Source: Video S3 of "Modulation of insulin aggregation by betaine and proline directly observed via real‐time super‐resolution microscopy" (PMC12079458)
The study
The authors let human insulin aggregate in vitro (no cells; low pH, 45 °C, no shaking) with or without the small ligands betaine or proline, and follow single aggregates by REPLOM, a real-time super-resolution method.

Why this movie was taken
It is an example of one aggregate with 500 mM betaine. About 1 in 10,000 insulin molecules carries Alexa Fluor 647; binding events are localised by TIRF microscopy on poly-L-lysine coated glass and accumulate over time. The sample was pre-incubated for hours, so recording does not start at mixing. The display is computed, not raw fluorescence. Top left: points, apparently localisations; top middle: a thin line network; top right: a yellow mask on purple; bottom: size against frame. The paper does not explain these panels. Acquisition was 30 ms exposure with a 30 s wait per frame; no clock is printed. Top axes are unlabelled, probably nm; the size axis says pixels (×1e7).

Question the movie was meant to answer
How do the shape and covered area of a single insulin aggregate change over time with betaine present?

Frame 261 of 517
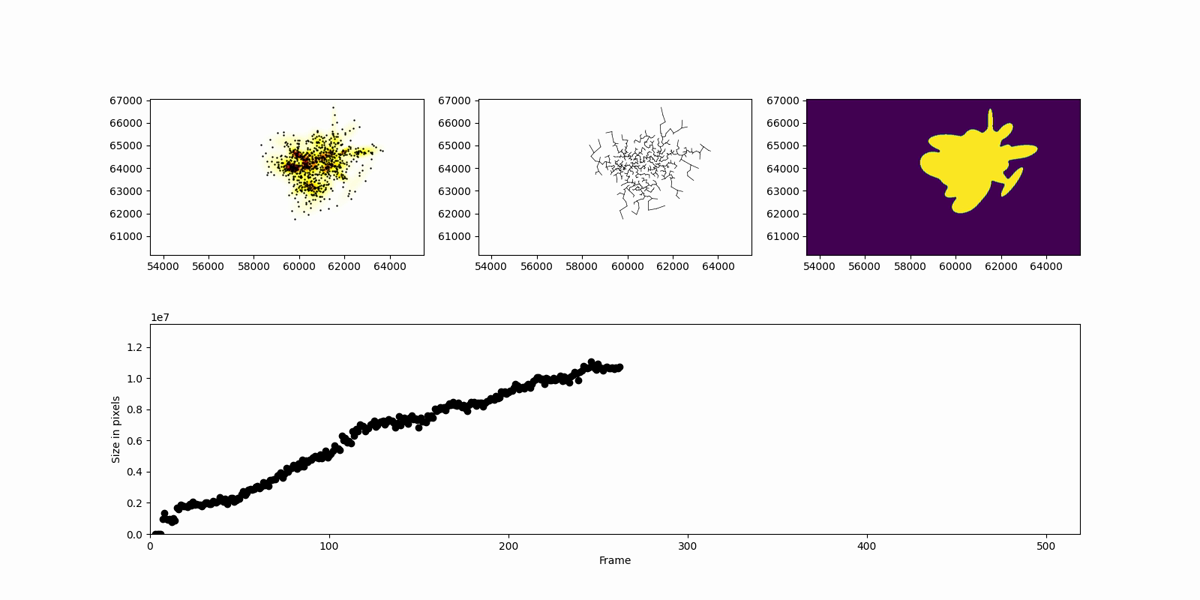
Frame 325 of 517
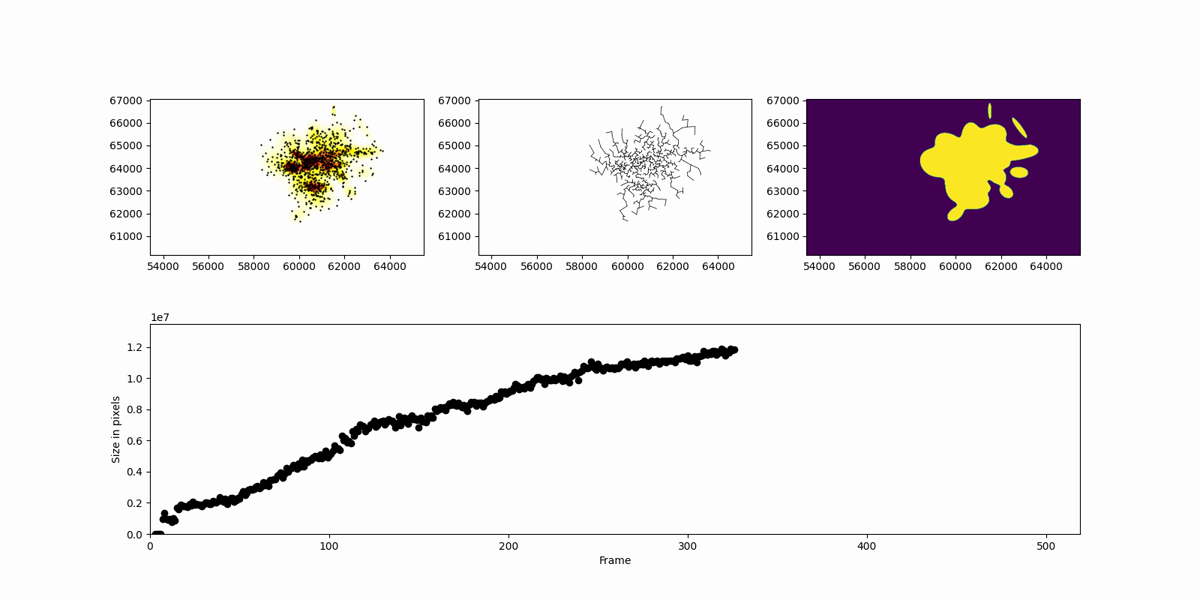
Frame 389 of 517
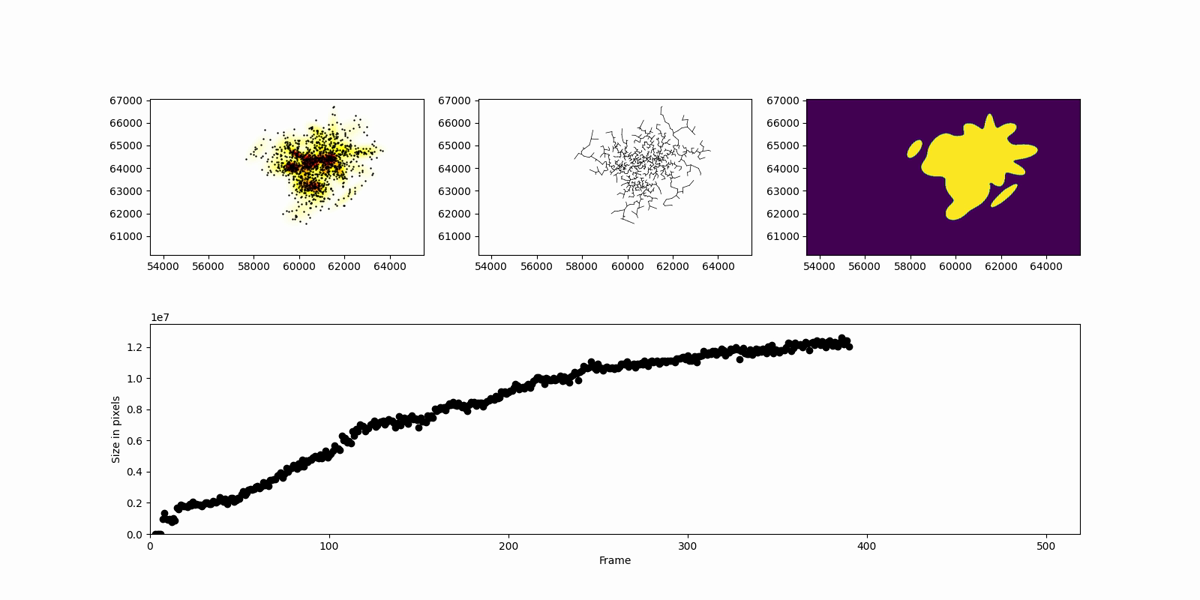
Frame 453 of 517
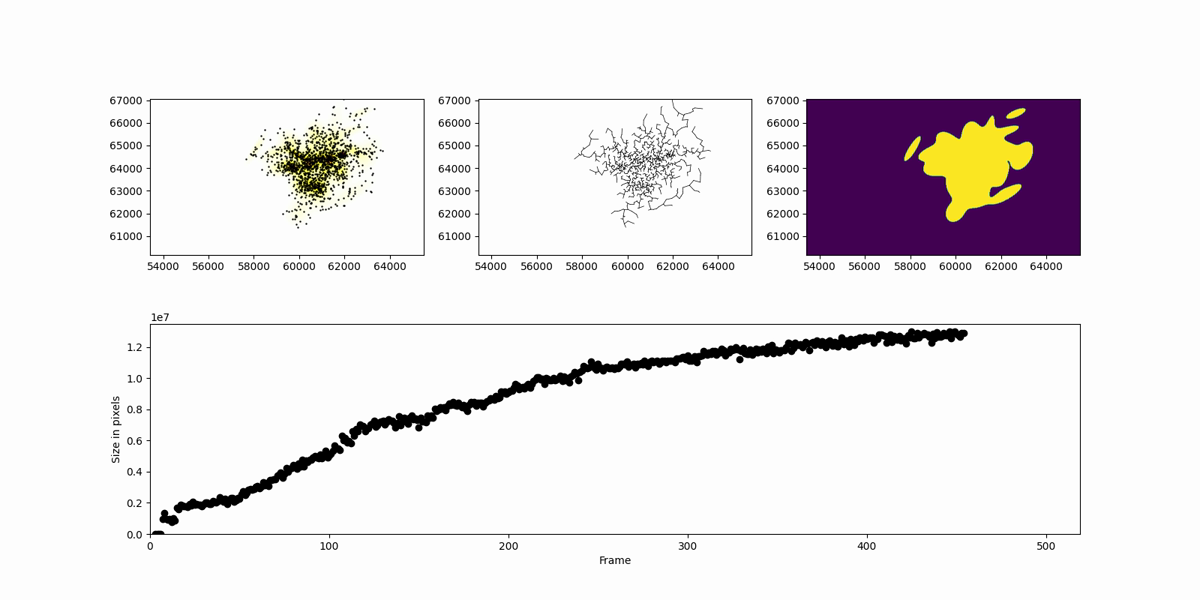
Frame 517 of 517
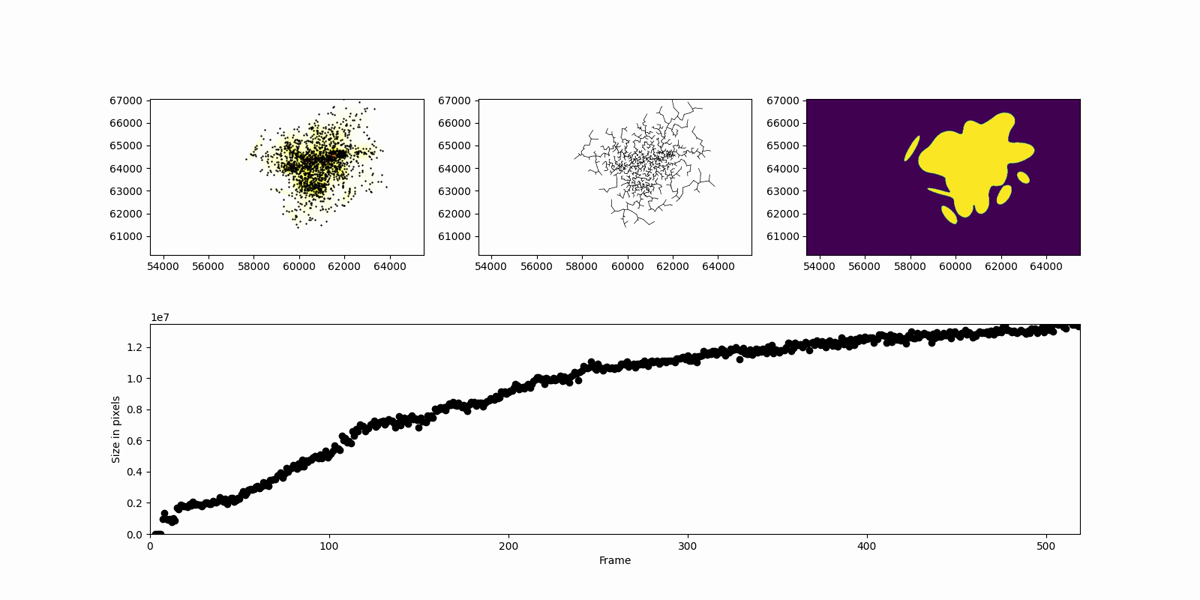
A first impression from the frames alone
Old, quiet amyloid restarts local insulin uptake after more than three hours. The strip leading to the stalled tip is present by about frame 16 and takes up little insulin for some 400 frames. From about frame 415, detections pack into a compact patch a few hundred nanometres across, which becomes one of the densest sites by frame 453. Distant edge additions in the same period are sparse, so a general rise in binding would not explain it. A delayed secondary nucleation event on an old fibril surface, or a fibril stacking upward, would fit. A preformed particle landing from solution, or local drift into focus, could look similar. A patch this wide is hard to explain by repeated detection of one fluorophore.

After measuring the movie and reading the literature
Late amyloid "restart" is probably a registration jump
In this one movie a spot on an insulin clump seems to wake up after three and a half hours, but the pattern of new detections elsewhere on the clump shifts sideways by about half a micrometre at the same time, so the "restart" is most likely an already busy spot drawn in a displaced place, although raw images to prove this are not available.

What cannot be tested comes first: there are no raw frames or fixed markers, so the cause of the displacement described here is inferred. All counts come from one aggregate in one movie.

The aggregate is insulin amyloid on glass; each dot is a labelled molecule located as it binds. The first reader saw an old, quiet part take up insulin again after about three and a half hours. The drawing does show it: 2 of the new detections in frames 311-410 fall in the patch, and about 30 in the next hundred frames, while the total rate stays flat. The line-network panel shows it too, so it is not a colour effect. A single landing or a long-lived dye is unlikely: detections spread over 100 frames and more than 100 nm, 28 of 31 remain after joining repeats, and the method's authors report a dye life below one frame. The site was slow, not silent.

The 'restart' reading weakens when the whole aggregate is examined. The busy core falls from 18 events to 3 as the patch rises from 4 to 22. Maps before and after frame 410 match only when shifted 13 px, about 570 nm if the axes are in nm. With both hotspots removed, the same 13 px remains, in 6 of 6 regional drop-outs within 11-18 px, and block shuffles give p of 0.004 to 0.02. Planted shifts are recovered in 96% of trials. The likeliest reading is an active core drawn over an old strip by residual drift or faulty drift correction: about 70%.

Several measurements count against this. Shifts of 10 px or more also appear at 3 of 14 splits not close to frame 410, so drift at other times, or growth itself, can give such a value. The test failed in frames 270-320, where correlation was low. After realignment the hotspot is still twice as busy (21 then 42 events per 100 frames), which displacement alone does not explain, though crowding may hide dots in the core. The return near frame 465 and the opposite jump near 320 are suggestive only. Genuine late nucleation keeps about one chance in eight.

The paper reports neither a restart nor a displacement; it says drift was corrected with NanoJ-Core, and its figures give end-point images, one area curve and one rate per aggregate. The nearest work is the original REPLOM paper, which proposes surface nucleation for insulin and warns of jumps in area curves. What is left is a caution for this movie alone. Offsets of raw images around frame 405, against a fixed marker, would decide it.

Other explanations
Genuine local restart (secondary nucleation or fibril stacking), about 14%. For: the increase is compact and persistent, wider than the method's 66 nm FWHM, and the hotspot rate doubles even after realignment. Against: events outside the hotspots shift by nearly the same vector, 6 of 6 regional drop-outs agree, and the core falls quiet as the patch starts.
Real sideways change of the growth zone, or the aggregate moving on the glass, about 12%. For: shifts at other times in this growing aggregate and events that cannot be told from instrument drift without a fixed reference. Against: cross-correlated pattern is kept through a change of about ten frames. Bodily movement would also remove the restart reading.
Landing particle or repeated detection of few dyes, about 4%. For: 13 pairs within 3 frames and 3 px against 6.9 +/- 2.2 shuffled, and events 412-418 run in one direction. Against: 28 of 31 events remain after linking repeats (1 frame, 2 px), 11 under the severest linking; published dye lifetime 0.78 frames.
Display colour or mixture fit: excluded as sole cause (network panel). Local focus change: does not predict a shift; not directly testable.

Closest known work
Nearest: PMC9392779 (opened), the original REPLOM insulin paper. Same method and protein; suggests secondary nucleation at the aggregate surface, compares images before and after drift correction, gives dye lifetime about 0.78 frames, and says area curves have jumps from mixture fitting and segmentation. In the passages read it describes neither a late restart at an old site nor a displaced detection pattern. What is left as new is only a caution about this one movie.
PMC10288637 (opened): clusters growing on amyloid-beta 42 fibril sides by dSTORM at successive times; other protein, separate samples.
PMC10100569 (opened): stop-and-go growth of single prion fibrils; pauses are in fibril elongation.
PMC12923811 (opened): rare growth defects drive amyloid-beta secondary nucleation; kinetic and binding evidence.
PMC10897458 (opened): SEMORE, the clustering method.

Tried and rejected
Heat-map darkening. Single landing or static dye. Dye persistence (lifetime). General rise in binding. My first reading, that this was genuine and one of several local bursts, was dropped after a check. Independent-event permutation (0 of 3,000) was too generous and is replaced by frame-block shuffles. Identity with the Fig. 3c aggregate left open.

